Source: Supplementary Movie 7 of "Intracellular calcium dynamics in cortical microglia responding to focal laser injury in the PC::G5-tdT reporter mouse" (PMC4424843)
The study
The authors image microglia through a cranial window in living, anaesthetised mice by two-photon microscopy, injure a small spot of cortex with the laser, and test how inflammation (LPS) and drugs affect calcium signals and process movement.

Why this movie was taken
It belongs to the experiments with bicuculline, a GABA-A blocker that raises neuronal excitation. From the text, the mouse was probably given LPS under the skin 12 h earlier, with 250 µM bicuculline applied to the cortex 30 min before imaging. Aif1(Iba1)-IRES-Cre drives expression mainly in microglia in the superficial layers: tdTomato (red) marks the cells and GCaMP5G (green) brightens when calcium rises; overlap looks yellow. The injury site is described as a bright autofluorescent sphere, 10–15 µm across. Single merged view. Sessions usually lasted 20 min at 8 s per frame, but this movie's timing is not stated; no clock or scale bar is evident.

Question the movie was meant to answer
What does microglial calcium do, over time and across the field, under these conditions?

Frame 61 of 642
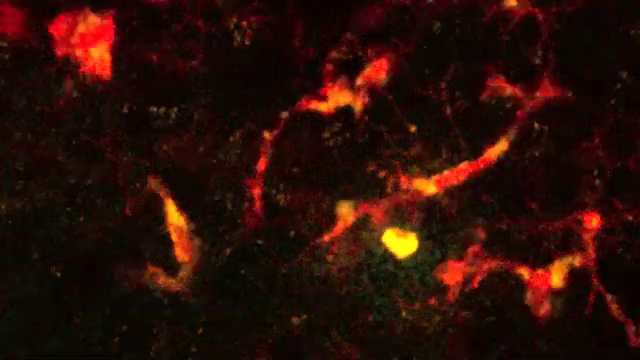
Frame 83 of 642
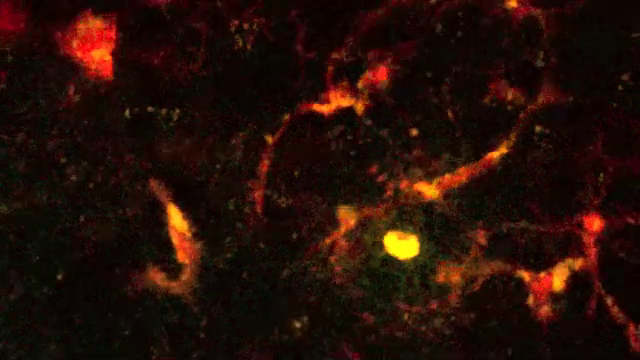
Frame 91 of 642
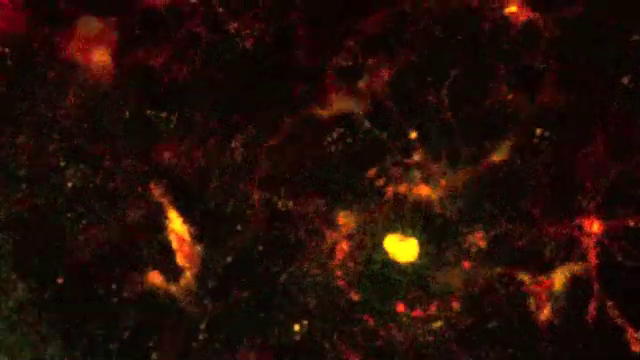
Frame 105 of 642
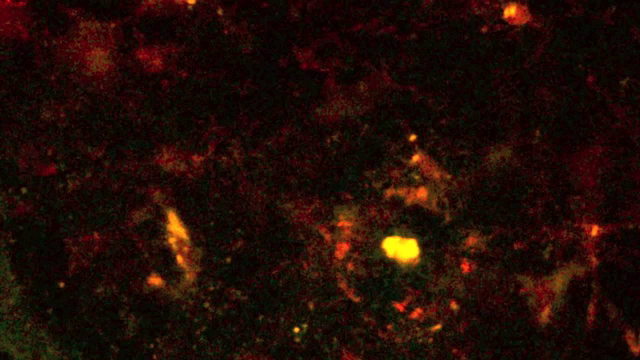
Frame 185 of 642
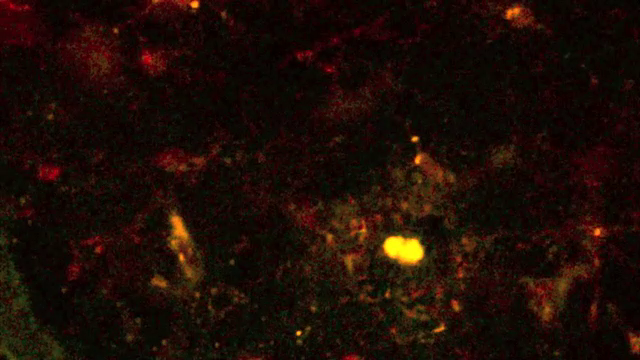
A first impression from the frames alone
A cell body or large process bulb seems to round up, move to the wound and spread out. Seen: when the plane first reaches this depth (61-83), the body is splayed, with several short branches and a clear gap to the lesion. When the same depth returns (233-267), it is a compact ball on a thin stalk and its centre is roughly half a lesion diameter closer to the lesion. When the depth returns again (455-476), the ball is replaced by a diffuse veil against the lesion. The smooth extension and forked cell come back in their old places each time, so sideways drift is a poor explanation. Established: microglia usually send fine processes to a small laser wound within minutes while their somata stay put. Inference: this may be a thick bulbous pseudopod, or a rapidly moving body, that then flattens on the wound, a different mode from the fine-process front. The notes treated it only as a depth landmark.

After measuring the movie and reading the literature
A lobe beside a wound rounds and shifts
In one movie of an inflamed, bicuculline-treated mouse brain, one thick branched lump of an immune cell looked rounder and about half a wound-width closer to a tiny laser wound five minutes later, most likely a large process tip rather than a moving cell body, but without a depth scan a tilted, unmoving cell cannot be excluded.

The test that would decide this, a z-stack over time with a nuclear label, cannot be run on a single-plane movie, and there is only one object in one movie. What follows is narrower than the first reader's claim.

Microglia answer a small laser wound with fine processes within minutes, while cell bodies usually move only hours later. The first reader saw a bulkier response: a branched body that later looked like a ball nearer the wound, then a veil. The focal plane in this movie jumps, so depth had to be handled first.

Three excursions reveal the same deep structures. Patches away from the wound match frames 233 and 273 to 79, and 237 and 269 to 73, though several visit-1 frames match almost equally well. In these views, aligned to the forked cell, the body is 12-16 pixels closer to the wound, about 0.4-0.5 wound diameter. Red falls at the old site and roughly doubles at the new one. Nine of ten reference tiles moved at most about 5 pixels; the body tile fitted best at 9-18 pixels, with a poor fit because its shape changed. So a changed shape and place are seen. The spreading step is weak: the ball is gone at 455-477, but depth match is poorer and red has bleached.

Some measurements speak against motion. Within each visit the body lies nearer the wound in deeper frames, and a bulb beside the wound is brighter and displaced outward at the second visit. The plane may be locally deeper there. A tilted, static cell therefore keeps about 25%.

If it moved, the speed, using an inferred clock and scale, is about 1-1.7 micrometres a minute: slower than process tips here, but far faster than cell bodies at laser lesions elsewhere, 3-4.5 micrometres an hour. With its stalk and its later disappearance, a process lobe is the best reading, about 52%. Any role for LPS, bicuculline or calcium is untested.

None of four testable movies shows a second case; Video 8 is green only. Of 16 well-tracked bright spots in Videos 1, 3 and 6, 15 moved at most 4.3 pixels; one apparent large shift is probably a tracking jump.

The paper reports thickened bulbous endings and, for this movie, a spherical containment, but neither describes nor plots this lobe; Figures 3 and 4 do not show it. The nearest opened study, PMC13476746, covers fast processes and slow bodies. What is left is one possible, unusually large ending: a modest new case of known behaviour.

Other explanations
1. Static slanted cell with locally different depth at the wound (about 25%). For: jumping plane; centroid nearer the wound in deeper frames; neighbouring bulb brighter and displaced at visit 2; ball still present in 241-265, deeper than visit 1. Against: within visit 1 the body tile moves at most 1 px at NCC 0.87-0.92, and no visit-1 frame shows the body at the visit-2 place. 
2. Whole cell body moving (about 13%). For: soma-like size. Against: published somata move 3-4.5 um/h; of 16 bright spots tracked at r >= 0.85 at all times in Videos 1, 3, 6, 15 moved at most 4.3 px toward the wound; no compact body at visit 3. 
3. Passive deformation by wound swelling (about 6%). For: moving bulb. Against: it moved outward, the body inward; branches would not vanish. 
4. Bleaching or display alone (about 4%). For: red fades. Against: absolute red rises at the new site.

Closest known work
Nearest opened: PMC13476746 (passages): laser lesion in mouse cortex; fine processes arrive within minutes, about 26% of cell bodies migrate later at 3-4.5 um/h with a long leading process. Same injury; left as new here is only one possible soma-sized lobe that rounds and shifts within about 5 min. 
PMC4424843 (source, opened): bulbous endings and spherical containment; lobe not described. 
PMC5713335 (opened at passages): review reusing these data; no such lobe in passages read. 
PMC4634193 (opened at passages): slices after status epilepticus; process velocity to laser lesion unchanged; somata larger, amoeboid with severe seizures. 
PMC13171100 (search opening only): meningeal macrophage calcium; relevant if the thick superficial cells are border macrophages. Five searches: checks.

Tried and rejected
Whole-field drift: nine of ten reference tiles moved at most about 5 px, the body tile -9 to -18 px. 
Bleaching alone: absolute rise at new site. 
Segmentation at 277-281 caught debris (area 118-166 px) and at 481-487 the veil (x 413-414); not used. 
A second event left of the wound: veil rose gradually from 2.0-2.4 to 3.3-3.9 relative to the smooth extension, with no clear moving ball; not claimed. 
Soma control: 32 bright spots tested in Videos 1, 3 and 6; only 16 kept r >= 0.85 throughout. One of these (Video 1 at 106,331) appeared to move 17-19 px toward the wound, likely a jump to a bright neighbour 18 px away, unproven. Among poorer matches some jumped more than 10 px (e.g. Video 6 at 264,367). Spots were not verified as somata, and pixels are coarser in Videos 1 and 6 (lesion core 120-154 px in area), so the limit there is about a third of a lesion diameter. 
View attempts in checks failed and were repeated after opening.

